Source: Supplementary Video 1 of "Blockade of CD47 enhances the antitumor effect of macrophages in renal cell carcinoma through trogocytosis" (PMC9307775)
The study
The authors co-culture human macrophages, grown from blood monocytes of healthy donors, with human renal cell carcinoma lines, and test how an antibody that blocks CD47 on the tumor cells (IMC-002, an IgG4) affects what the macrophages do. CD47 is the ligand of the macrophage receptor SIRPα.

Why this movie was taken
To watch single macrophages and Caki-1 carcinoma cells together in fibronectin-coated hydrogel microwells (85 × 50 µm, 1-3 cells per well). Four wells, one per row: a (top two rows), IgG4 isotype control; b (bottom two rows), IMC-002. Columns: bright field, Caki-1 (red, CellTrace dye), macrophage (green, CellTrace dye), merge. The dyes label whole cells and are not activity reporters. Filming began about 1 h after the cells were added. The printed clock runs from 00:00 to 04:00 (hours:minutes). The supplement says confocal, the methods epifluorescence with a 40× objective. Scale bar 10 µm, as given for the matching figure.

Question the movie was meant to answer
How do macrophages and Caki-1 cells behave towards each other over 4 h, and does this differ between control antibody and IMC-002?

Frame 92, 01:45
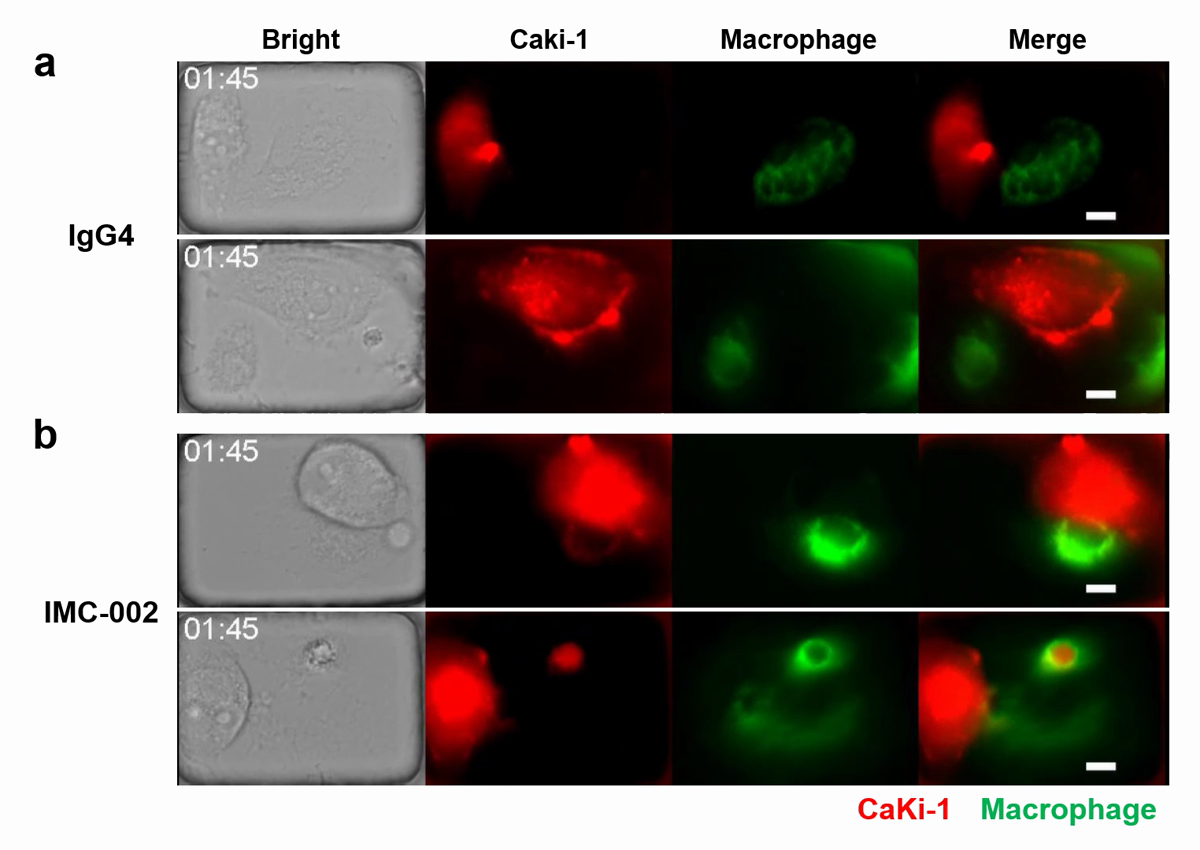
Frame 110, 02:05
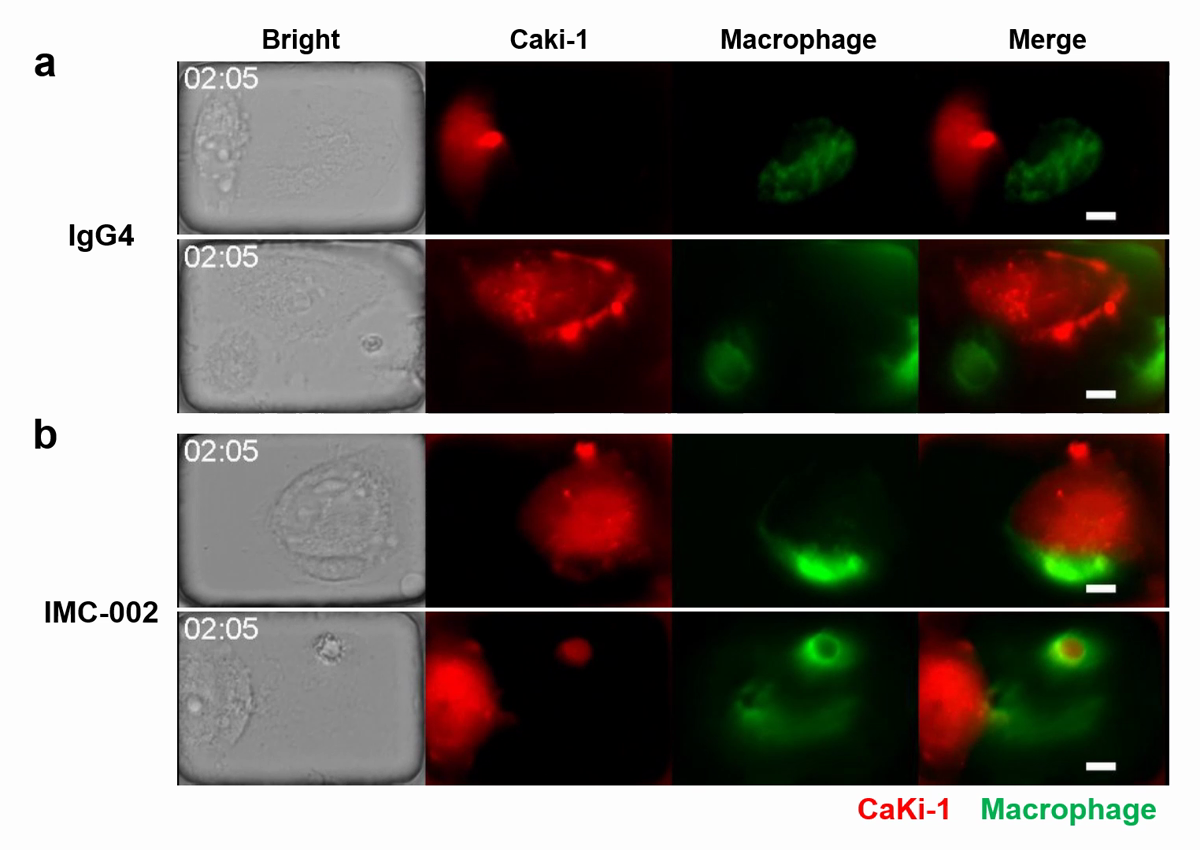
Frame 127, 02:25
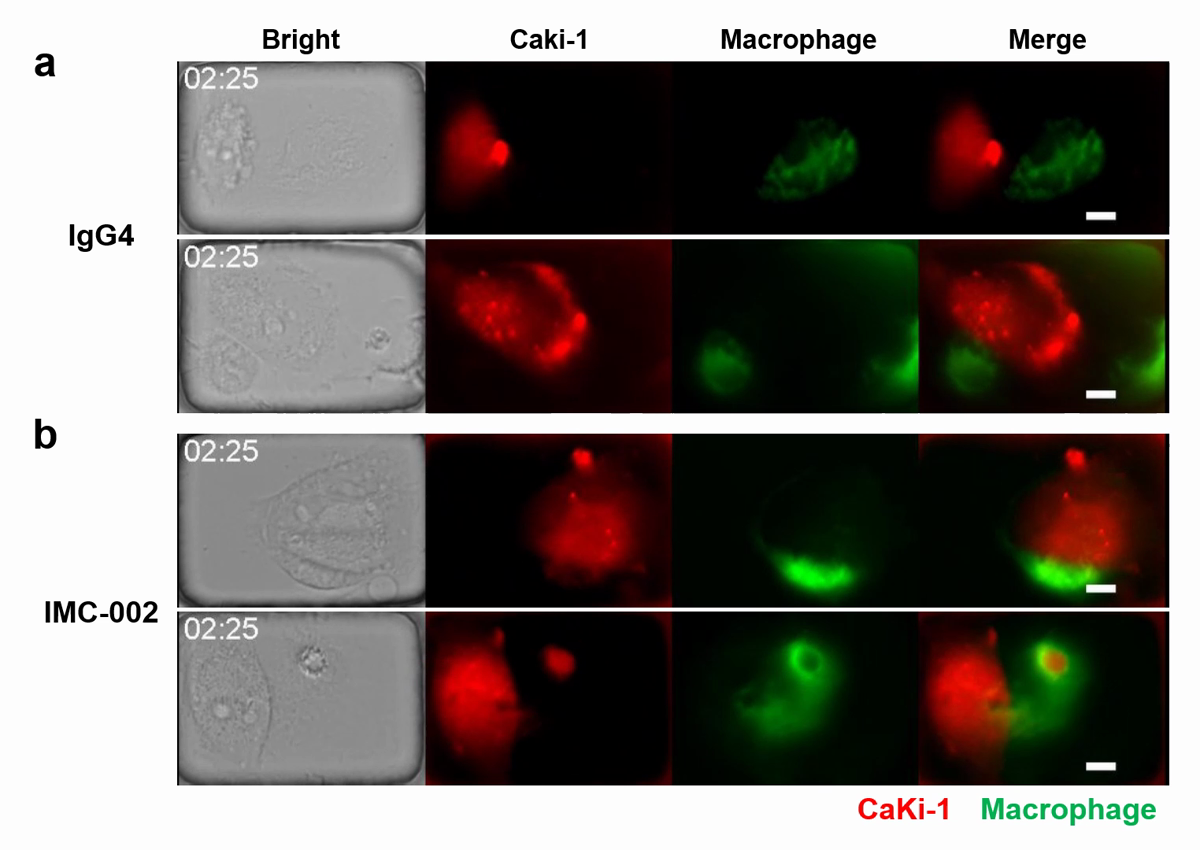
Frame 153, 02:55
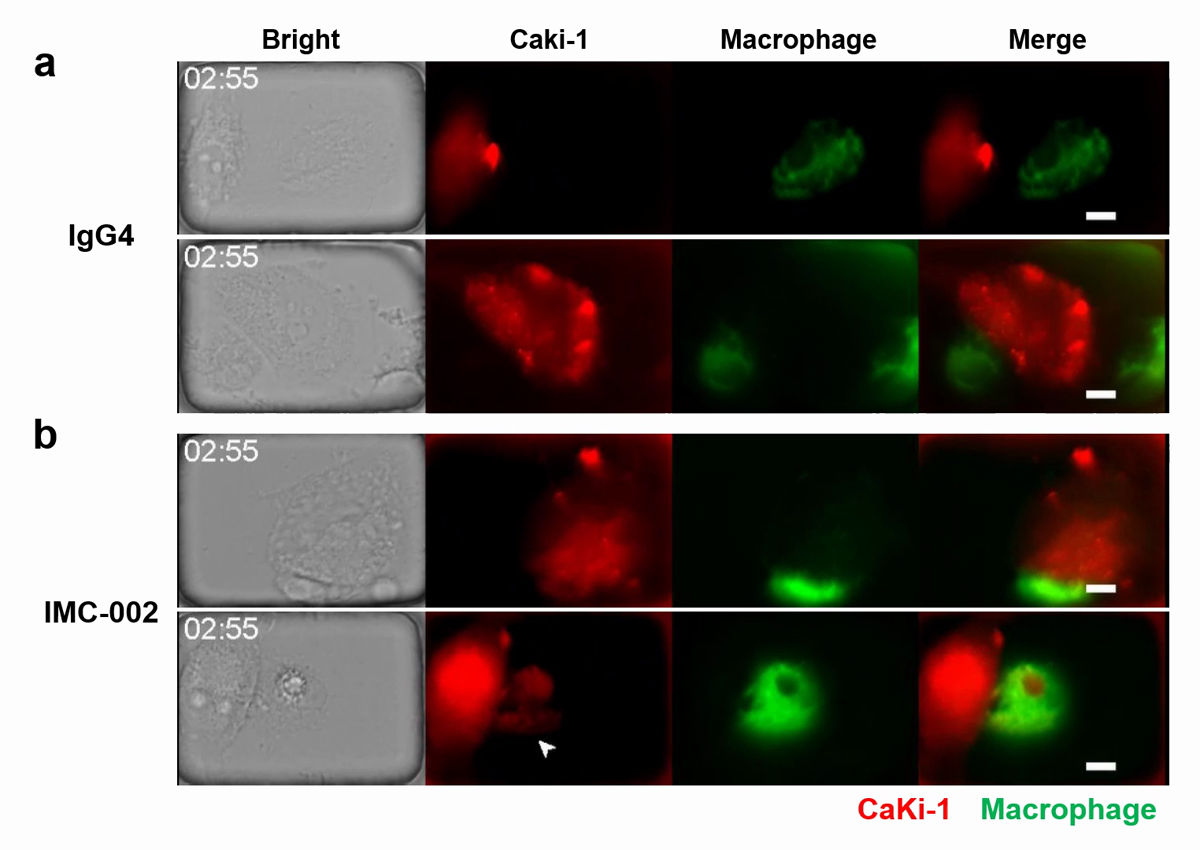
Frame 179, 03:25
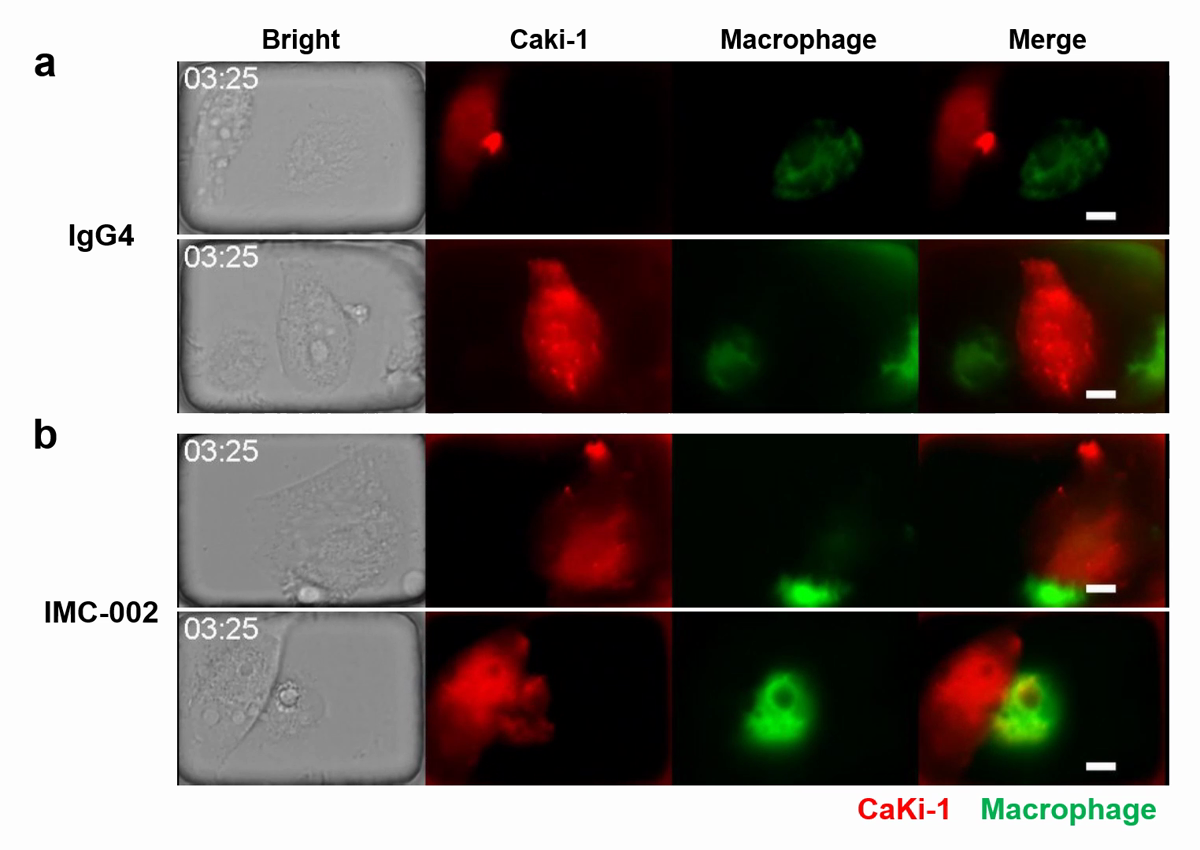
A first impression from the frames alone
Caki-1 signal in the macrophage appears exactly as that macrophage condenses, so it may be unmasked and not newly acquired. Seen: from about 02:15 to 02:45 the thin, diffuse macrophage dye gathers into a compact, much brighter body, and the Caki-1 patch becomes detectable in the same interval (faint at 02:30, clear by 02:45). Inference: thin cytoplasm could already have held tumor dye below detection, acquired from the old phagosome or while the tumor cell lay over it until 01:30, and contraction then concentrated it. This weakens two claims in my summary: that nibbling began at 02:30, and that the macrophage was equally labelled beforehand (true of the ring, not of the body). Plain bleed-through is still disfavoured because the Caki-1 patch does not match the macrophage dye distribution.

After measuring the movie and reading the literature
Tumor dye appears slightly after a macrophage shrinks
In one filmed macrophage, cancer-cell dye becomes visible slightly after the cell pulls itself together, so evenly spread old dye being concentrated probably does not explain all of it, but the movie cannot prove that the dye is newly taken up.

This rests on one macrophage in one of four wells, with no second movie. Three deciding tests cannot be run: unclipped total dye, depth, and a single-stained macrophage that rounds up.

In the second IMC-002 well, a spread macrophage holding an old red inclusion draws itself together beside a Caki-1 cell, and tumor dye becomes visible in its body. The first reader asked whether the dye was new or merely unmasked.

The contraction is real: area falls from about 9,950 px at 02:20 to 6,800 at 02:55, while total green rises only about 10%. The warning is sound. The red background is clipped to zero over about half the panel, and a hidden level of 14-21 display units would account for the whole later signal. The first visible red therefore does not date the start of nibbling; a red tongue, perhaps a tumor process, is at the contact from about 01:30.

Concentration of evenly spread dye nevertheless fits poorly. At matched macrophage dye, red is 5.0 [2.5-8.5] at 02:35 and 17.9 [10.7-23.4] at 02:40, then 13-27. A model with free gain and free clipping offset over-predicts the red at 02:30-02:35 about four- to sixfold. Red is also highest toward the tumor cell. 

Several measurements count against simple uptake. Most of the rise is a single five-minute step at all distances, with no front leaving the contact. At equal green, pixels nearest the inclusion hardly rise while others do, so red is not spread like green, and dye in vesicles that gather late could give the same result. Sharpness of both dyes drifts, so focus or shape may contribute. A matched measure that includes the inclusion's surround shows no clean rise from the earliest frames. The inclusion dims from about 153 to 79 between 02:45 and 03:05 and may contribute late, but body red had already quadrupled by 02:40.

Bleed-through is unlikely because red varies at fixed green and the filters are well separated, although the reader's reason for rejecting it is weak: red and green are well correlated in the body.

I put 0.50 on net tumor material entering from the tumor side, 0.22 on uneven earlier dye, 0.13 on the inclusion and 0.08 on evenly spread dye. Origin, internalization and mechanism are untested.

The authors mark this patch with arrowheads and plot trogocytosis in Fig. 3d; Fig. 3a shows another well, and Fig. 2e,f is a separate end-point assay. The passages read do not discuss thickness. PMC3022012 describes label near the contact that later spreads. What remains is a caution about scoring this well.

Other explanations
Main source of the visible red, probabilities sum to 1 with 0.50 above.
1. Pre-existing dye held unevenly (for example vesicles) and gathered later than the cytosol: 0.22. For: single step at all distances; uneven red at equal green; clipping. Against: nothing decisive; contact-high gradient is only mildly unfavourable. Needs unclipped data before 02:15.
2. Release from the old phagosome: 0.13. For: core red 141-164 at 140-165 min, then 112, 108, 85, 79 at 170-185; faint red just below it at 02:30. Against: body red had already quadrupled at 160 with the core unchanged; matched pixels nearest the phagosome hardly rise; core green dips too at 165-175; disk total falls by at most 5-11k against a 59-76k body gain at 175-190, though the disk includes body signal.
3. Evenly spread pre-existing dye, purely concentrated: 0.08. For: same interval, clipping, plausible offset. Against: even-dye model and matched-green step.
4. Focus or shape change at 155-160 min: 0.05 as the main source. For: sharpness drift and single step. Against: tumor bright-field sharpness is steady across that step (0.0200, 0.0205), total green changes 634k to 677k.
5. Green-to-red bleed-through: 0.02. Against: red changes at fixed green and varies several-fold at fixed green within one frame; filters 575/40 and 770/75; IgG4 macrophage at green 200-255 shows red about 6 (scaling may differ). The first reader's argument is weak, since red and green correlate at 0.75-0.87 over most of 160-200 min. Tumor glare: low-green pixels at the same distances stay at 0.1-2.2 except 6.3 at 165 min.

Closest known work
Nearest: PMC9307775 (source, opened): reads such dye as trogocytosis; does not separate uptake from concentration. PMC3022012 (opened, passages): RAW264.7 macrophages capture rituximab label as sub-micron puncta near the contact, which later spread through the cell. Same: label nearest the contact. Differs: surface antibody, other cells, no contraction; and its spread over time is not seen as a front here. PMC12716991 (opened, passages): macrophage trogocytosis separated from phagocytosis with surface and volume markers; no thickness issue in the passages read. PMC12377716 (opened, passages): phagolysosomal clearance; passages do not test rival 2. Searches for thickness or rounding artefacts gave no match by title or opening. Left as new: only a caution about one well.

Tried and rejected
Summed red as a conservation test: not usable, the background is clipped and a 14-21 unit offset would hide everything. Merge panel as an unclipped copy: not usable. Early tumor masks swallowed the patch after 185 min, replaced by a 14 px disc; that mask in turn fails at 195-205 min. The wide 100-150 green band was replaced by 110-130 because its mean drifted. My claim in the first draft that glare showed 'no rise' is now given as numbers. The first forecast used frames 175 and 190 for fitting, gave 0.40-0.44 at 145-155, but also 0.43-0.79 at 90-140, so it is not a monotonic rise; early frames depend on few bright pixels near the phagosome and the tongue. The idea of a front moving out from the contact was tested and not found.

